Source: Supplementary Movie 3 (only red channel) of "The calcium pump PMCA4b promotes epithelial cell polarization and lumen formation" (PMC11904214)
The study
The authors change the level or form of the plasma membrane calcium pump PMCA4b in human MCF-7 breast cancer cells (silenced, overexpressed, or a trafficking mutant) and test what this does to cell organisation and membrane traffic.

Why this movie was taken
It is part of a wheat germ agglutinin (WGA) uptake assay comparing these cell lines. The cells here stably express GFP-PMCA4bLA, a pump mutated in its C-terminal di-leucine endocytic motif; the GFP channel is not shown in this file. Red is fluorescent WGA, which binds sugars (N-acetylglucosamine, sialic acid) on surface proteins and can be taken up into endosomes. Cells were given WGA for 10 min, washed, kept at 37 °C for 20 min, then filmed live by spinning disc confocal microscopy. Single panel, 76 frames, about 20 s apart (worked out from the clock), printed clock in min:s from 00:00 to 24:45. A scale bar is drawn; its length is not stated.

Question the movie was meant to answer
Where is the WGA signal in these cells, and how does it move or change over about 25 min?

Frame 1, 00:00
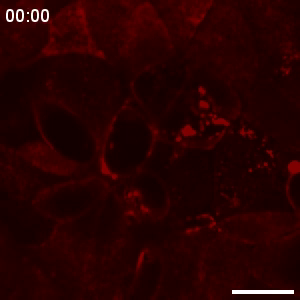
These are living MCF-7 breast cancer epithelial cells packed into a sheet, carrying a PMCA4b calcium pump whose di-leucine endocytic signal is mutated. PMCA4b normally expels Ca2+ across the plasma membrane, and endocytosis through this motif helps set how much pump stays at the surface. WGA tags sugars on many surface glycoproteins, so it follows general membrane traffic rather than the pump itself. Once internalised, such cargo typically passes through early endosomes, then recycles to the surface or moves on to late endosomes, lysosomes or the Golgi region. The assay asks which of these routes dominates here.

About 30 min after WGA was first added, the cells already hold it in several places. Some cells have gathered it into large, intense bodies with smaller puncta around them, probably endosomes that have fused or clustered; neighbouring regions hold only fine, scattered puncta. Other cells show weak diffuse signal, so uptake or focal depth differs between them. WGA also lines several smooth, dark ovals, thickening at places along the rim. These could be nuclei outlined by perinuclear membrane, or membrane-bound vacuoles or lumens between cells; without a nuclear marker or the GFP channel, one frame cannot decide. Movement of the puncta relative to these rims should help.

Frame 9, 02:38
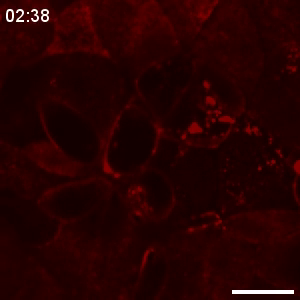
The WGA-loaded compartments are mostly holding their positions, with local rearrangement but little long-range transport. The whole sheet shifts together, which is drift, so only motion relative to neighbours counts. The large intense bodies keep their spacing and most keep their shapes, with no visible fusion. That suits slow, cargo-filled late endosomes or lysosomes, although surface folds or lumens that trap WGA could look similarly stable. One exception is the flattest body, next to the cell border: a tail of small puncta touching one end is separate from it by about 02:18. These were probably docked endosomes letting go, although a tubule pulled off the body would look alike.

The smaller compartments are more active. Beside one rimmed oval, coarse clumps reorganise over about two minutes into a finer, looped cluster of puncta, while fine puncta in the neighbouring cell shift slightly against each other. Short microtubule-based movements and remodelling of endosomes probably explain this, although a small focus change could contribute, as that oval's rim also sharpens.

The smooth ovals keep their outlines. A cluster hugging one side resembles a perinuclear recycling or Golgi-region pool, modestly favouring a nucleus there, but the other ovals remain unresolved.

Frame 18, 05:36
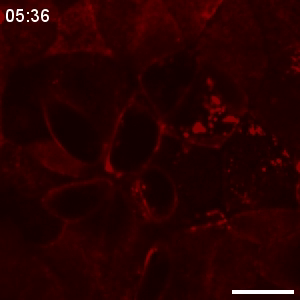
The WGA-positive membrane beside the lower rimmed oval is still remodelling, while most other compartments stay where they were. Over about three minutes its broad, looped cluster narrows gradually into a thin, beaded layer pressed along the oval's wall. Endosomes may be docking on, or merging with, this membrane. Equally, the optical section may have shifted from grazing a curved, WGA-rich surface to cutting it edge-on; the oval's dark interior opens by about 40% as the cluster narrows and the far rim sharpens, which favours this. Either way, the cluster now looks like part of the wall or tightly attached to it, which weakens my earlier case for a perinuclear pool and a nucleus. A vacuole or lumen lined with surface glycoproteins fits at least as well, but remains unproven.

After allowing for drift, the large bodies keep their shapes and spacing, and the chain of puncta running past them keeps its order. The small puncta between the bodies do change: those beneath the middle body draw together into a linked group that almost touches it, so small endosomes are probably gathering around a larger one. WGA cargo is therefore mostly being retained, with clustering over short distances and no clear wave of transport.

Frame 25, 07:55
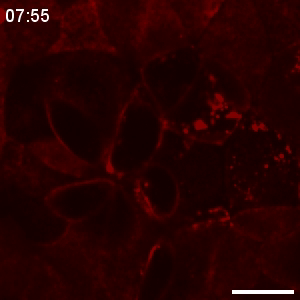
The cell with the large bodies is now gathering its WGA compartments together. The middle body, separate at 05:36, becomes continuous with the linked puncta beneath it by about 06:55, and the two form one lobed cluster with small gaps inside. Small endosomes are probably docking on a late endosome or lysosome, and the gaps argue against complete fusion, though contact and fusion cannot be told apart at this resolution. The other large bodies and the chain beside them keep their order, so this is local capture rather than sustained transport.

The membrane beside the lower rimmed oval also reorganises. The thin beaded layer gradually becomes a shorter, thicker band on the lower wall, while a punctum stands out more distinctly on the oval's inner side. Endosomes may be clustering, tethering and separating here, though a slightly different slice through folded membrane could look similar. A punctum inside the rim fits a vacuole or lumen better than a nucleus, but overlap in depth leaves this open.

A faint straight cell border separates the punctum-rich cell from a nearly punctum-free neighbour, supporting real differences in uptake or retention, or in the depth sampled.

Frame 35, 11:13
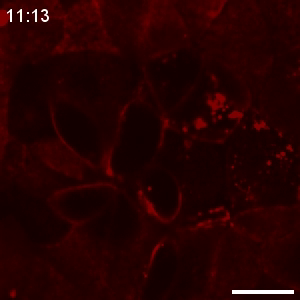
The cells are still storing their WGA rather than moving it on, and the lower rimmed oval remains a main site of change. Along its wall, the separate outer beads and inner line gradually draw together into one solid band, while the upper end recedes and the opposite wall brightens. WGA-bearing membranes may be packing together or fusing there, but brightening on both sides also fits a slightly different slice through a tilted wall.

The punctum inside the rim holds nearly the same place within the oval, so it is probably tethered to membrane above or below rather than floating freely. In intact cells, WGA should not reach nuclear pores, so a smooth WGA rim more easily fits a lumen or vacuole bounded by surface-derived membrane than a nucleus.

Elsewhere, the largest endosome-like cluster grows in outline by about a third as its gaps fill, becoming more compact, and one row of puncta at a cell border thickens by a similar amount. The bodies keep their order, so local clustering without net transport remains the best reading. The large central oval also lengthens by about a tenth, through a change in its shape or in the depth at which it is cut.

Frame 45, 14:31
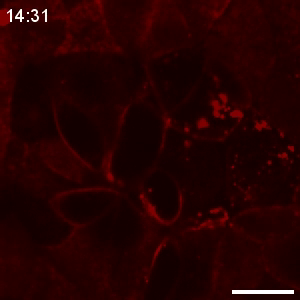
The cells are still holding their WGA in place, but the main remodelling has moved to the large endosome-like cluster. Over about three minutes, its compact mass gradually opens into curved, partly separated lobes, and by about 13:51 a free punctum beside it joins the lower lobe. The neighbouring large bodies keep their order. The cluster's earlier compaction was therefore not lasting fusion. It is more likely a group of tethered late endosomes or lysosomes that slide, rotate, make changing contacts and pick up small neighbours, perhaps pulled by motors, though tilting through the optical slice could also reshape it.

At the cell border below, the beads of the upper row draw into a more continuous, hooked line, and the clump beneath it enlarges by about a quarter. Membrane folds or closely docked endosomes could do this, and the frames cannot separate them.

The lower rimmed oval has settled: its band persists and its inner punctum stays close to the same wall, supporting tethering. WGA cargo is being locally rearranged, with no visible net transfer to another compartment.

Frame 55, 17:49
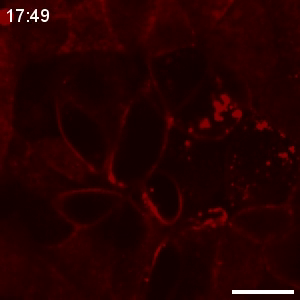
The cells are still retaining their WGA, and the clearest change is in the walls around the rimmed ovals. The lower right wall of the large central oval gradually becomes a continuous line reaching the top of the smaller oval below, while its upper left wall fades. This probably reflects a slightly different slice through a tilted membrane more than new delivery of WGA. The cell bordering the punctum-rich cell supports that, since it turns from a diffuse sheet of signal into a dark interior with a rim, as if the section had left its grazed surface. The large oval's wall also meets neighbouring cell borders at a bright junction, so it is more likely surface membrane around a lumen, or the outline of a cell, than a nuclear envelope.

I called the smaller oval's band settled, but its outer side is again becoming beaded along a smoother inner line. Endosomes docked on the wall, or folds of it, would look like this; full fusion now seems less likely. The inner punctum stays put.

The large endosome-like cluster stays lobed, its lobes becoming thicker and rounder as nearby puncta join them. The flat body next to the cell border contracts from an elongated to a nearly round outline, as a fluid-filled endosome would when it is no longer stretched or docked. The bodies keep their order, consistent with tethered compartments.

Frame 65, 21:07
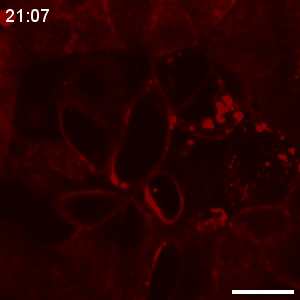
The cells are still holding their WGA, and the clearest individual movement is below the bright junction of cell borders. A small punctum there moves toward its larger neighbour over about two minutes; by 20:27, within one 20 s interval, it has shifted to one side, ending nearby but still separate. A short microtubule-based step, or release from a tether, could explain this. A fainter punctum was already close to the final place, so one vesicle may have faded as the other brightened. The large bodies keep their order.

The smaller oval's rim gradually becomes a more complete loop, its band running more smoothly into the upper wall, while its dark interior shrinks by nearly a fifth. Because the large oval's wall keeps much the same course, this may be local membrane remodelling, though a slight tilt remains possible. The outer beading I noted is therefore not a stable feature. The inner punctum stays near the same wall.

Two puncta also become more distinct just inside the upper wall of the dark polygonal region beside the endosome-like cluster. They may be endosomes rising into focus or gathering cargo. The bluntly triangular body broadens by about a fifth without splitting or joining the cluster.

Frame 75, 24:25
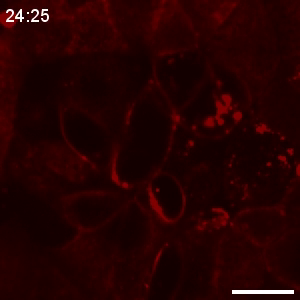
A WGA-bearing spot crosses the nearly punctum-free cell between the smaller oval and the punctum-rich cell, the fastest movement in this interval. It appears at about 22:06, travels roughly a fifth of the scale bar in 40 s, then loses sharpness, and faint curved signal lies in the same region at 24:25. A carrier moving along a microtubule and out of the slice would look like this, and membrane entering the slice could give the later arc. So this dim cell is not empty of WGA traffic, although one spot says little about its amount.

The stores change more slowly. In the large cluster, the lower lobe loosens from the lobes above and comes close to the neighbouring body, which widens toward it without clearly merging. Changing contacts between tethered late endosomes or lysosomes still explain this best. At the cell border below, the hooked line gradually rounds into an arc over a clump, so this membrane remains flexible. The smaller oval's band thickens along its lower wall while the upper rim stays thin, and the inner punctum keeps its place.

The brighter of the two puncta inside the polygonal region dims by about a fifth but stays visible. Retention of WGA is clear here, but tying it to the mutant pump requires the other cell lines, and identifying the compartments requires markers.

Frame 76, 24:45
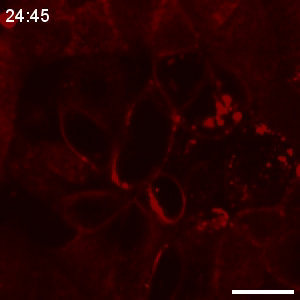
The cells show almost no net change over these last 20 seconds, so WGA is still being held in the same clustered bodies and membrane walls. In the large cluster, the lower lobe stays joined to the lobes above by a narrow neck and still lies beside its neighbour without merging, so contacts between these probable late endosomes or lysosomes last longer than one frame interval.

The one quick change is in the punctum below the bright junction, which flattens from a rounded spot into a short bar, with a faint trail toward the dimmer punctum beneath it. This may be an endosome being pulled along a microtubule or extending a tubule, but two small vesicles shifting past each other would look the same.

The faint signal in the dim region above the clump becomes weaker and more arc-like, so it probably reflects membrane at the edge of focus rather than a new WGA store. Small carriers can thus rearrange within seconds while the large stores stay put.

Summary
These MCF-7 cells carry a PMCA4b pump with a mutated di-leucine endocytic signal, a change that impairs its endocytosis and raises its surface level (PMC8002435). WGA reports general traffic of surface sugars, not the pump itself. At 00:00, about 30 min after labelling began, WGA already sits in large endosome-like bodies, fine puncta, cell borders and the rims of dark ovals. Most compartments keep their order, with only short, local movements.

The clearest change is clustering. In the cell with the large bodies, small puncta gather under one body and become continuous with it by about 06:55; this cluster then enlarges, opens into lobes and takes in more puncta by 17:49, while a flat neighbouring body rounds up. Late endosomes or lysosomes may be tethering or fusing, which the movie cannot separate. The border membrane below the punctum-rich cell condenses too, its bright area roughly doubling by 17:49. Beside the small lower oval, the loose cluster of 00:00 becomes a beaded layer by 05:36 and a thick crescent by 14:31, which persists. Here a moving focal section is a strong alternative: the oval's dark interior doubles and then shrinks again, and a nearby cell turns from a diffuse sheet into an outlined one. A single spot crosses an otherwise punctum-poor cell near 22:06.

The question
Partly answered. WGA occupies internal endosome-like bodies and puncta, cell borders, and oval rims. The companion recording of the same field with GFP places the large bodies inside a cell outlined by the pump, and shows the pump along the large oval's wall, so that rim is probably plasma membrane. The small oval lacks pump inside, has a pump-bearing border on its crescent side and pump-containing cytoplasm on the other; a vacuole or lumen is likely, but a nucleus is not excluded. Over 25 min, WGA redistributes locally into more compact bodies and border membrane (00:00, 06:55, 14:31, 24:45), with no visible wave of long-range transport or general clearance.

The movie does not identify the compartments or show whether the crescent is delivered cargo. The brightest bodies are at the display limit, so their loading cannot be measured, and the first 30 min of uptake was not filmed. The companion fields look different, with WGA mainly in clumps at cell junctions with the normal pump, and along many cell outlines and in scattered puncta after PMCA4 silencing, but one field each cannot show what the mutation does.

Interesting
1. The large central oval lengthens by about half between 00:00 and 17:49 and then stays that long, while its neighbour to the left becomes shorter. In the companion GFP recording, pump signal spreads inward beneath the large oval's wall, and a pump-bearing ring around a dark centre forms inside it between about 17:49 and 24:45, without WGA. It could be a new vacuole whose membrane escaped labelling, or a structure entering the slice. I am confident of the ring but not of its origin. Time-lapse z-stacks with nuclear and apical markers, and WGA added again at the end, would test this.

2. WGA gathers on one side of the small oval, with a punctum staying just inside that wall. This could be a polarised docking site or a membrane fold. I am moderately sure of the asymmetry but not of its cause. Rab11, podocalyxin and GFP-PMCA4bLA imaging, then electron microscopy, would test this.

3. Adjacent cells differ strongly: one holds large bodies, another fine puncta, and others almost none. The cell with large bodies is also among those most strongly outlined by the pump, but the punctum-rich cell is not, so pump level alone does not predict WGA content here. Endosome maturation, WGA access or focal depth may differ. I am confident of the difference, but not its cause. Whole-cell stacks with EEA1 and LAMP1, compared with GFP level per cell, would separate these explanations.

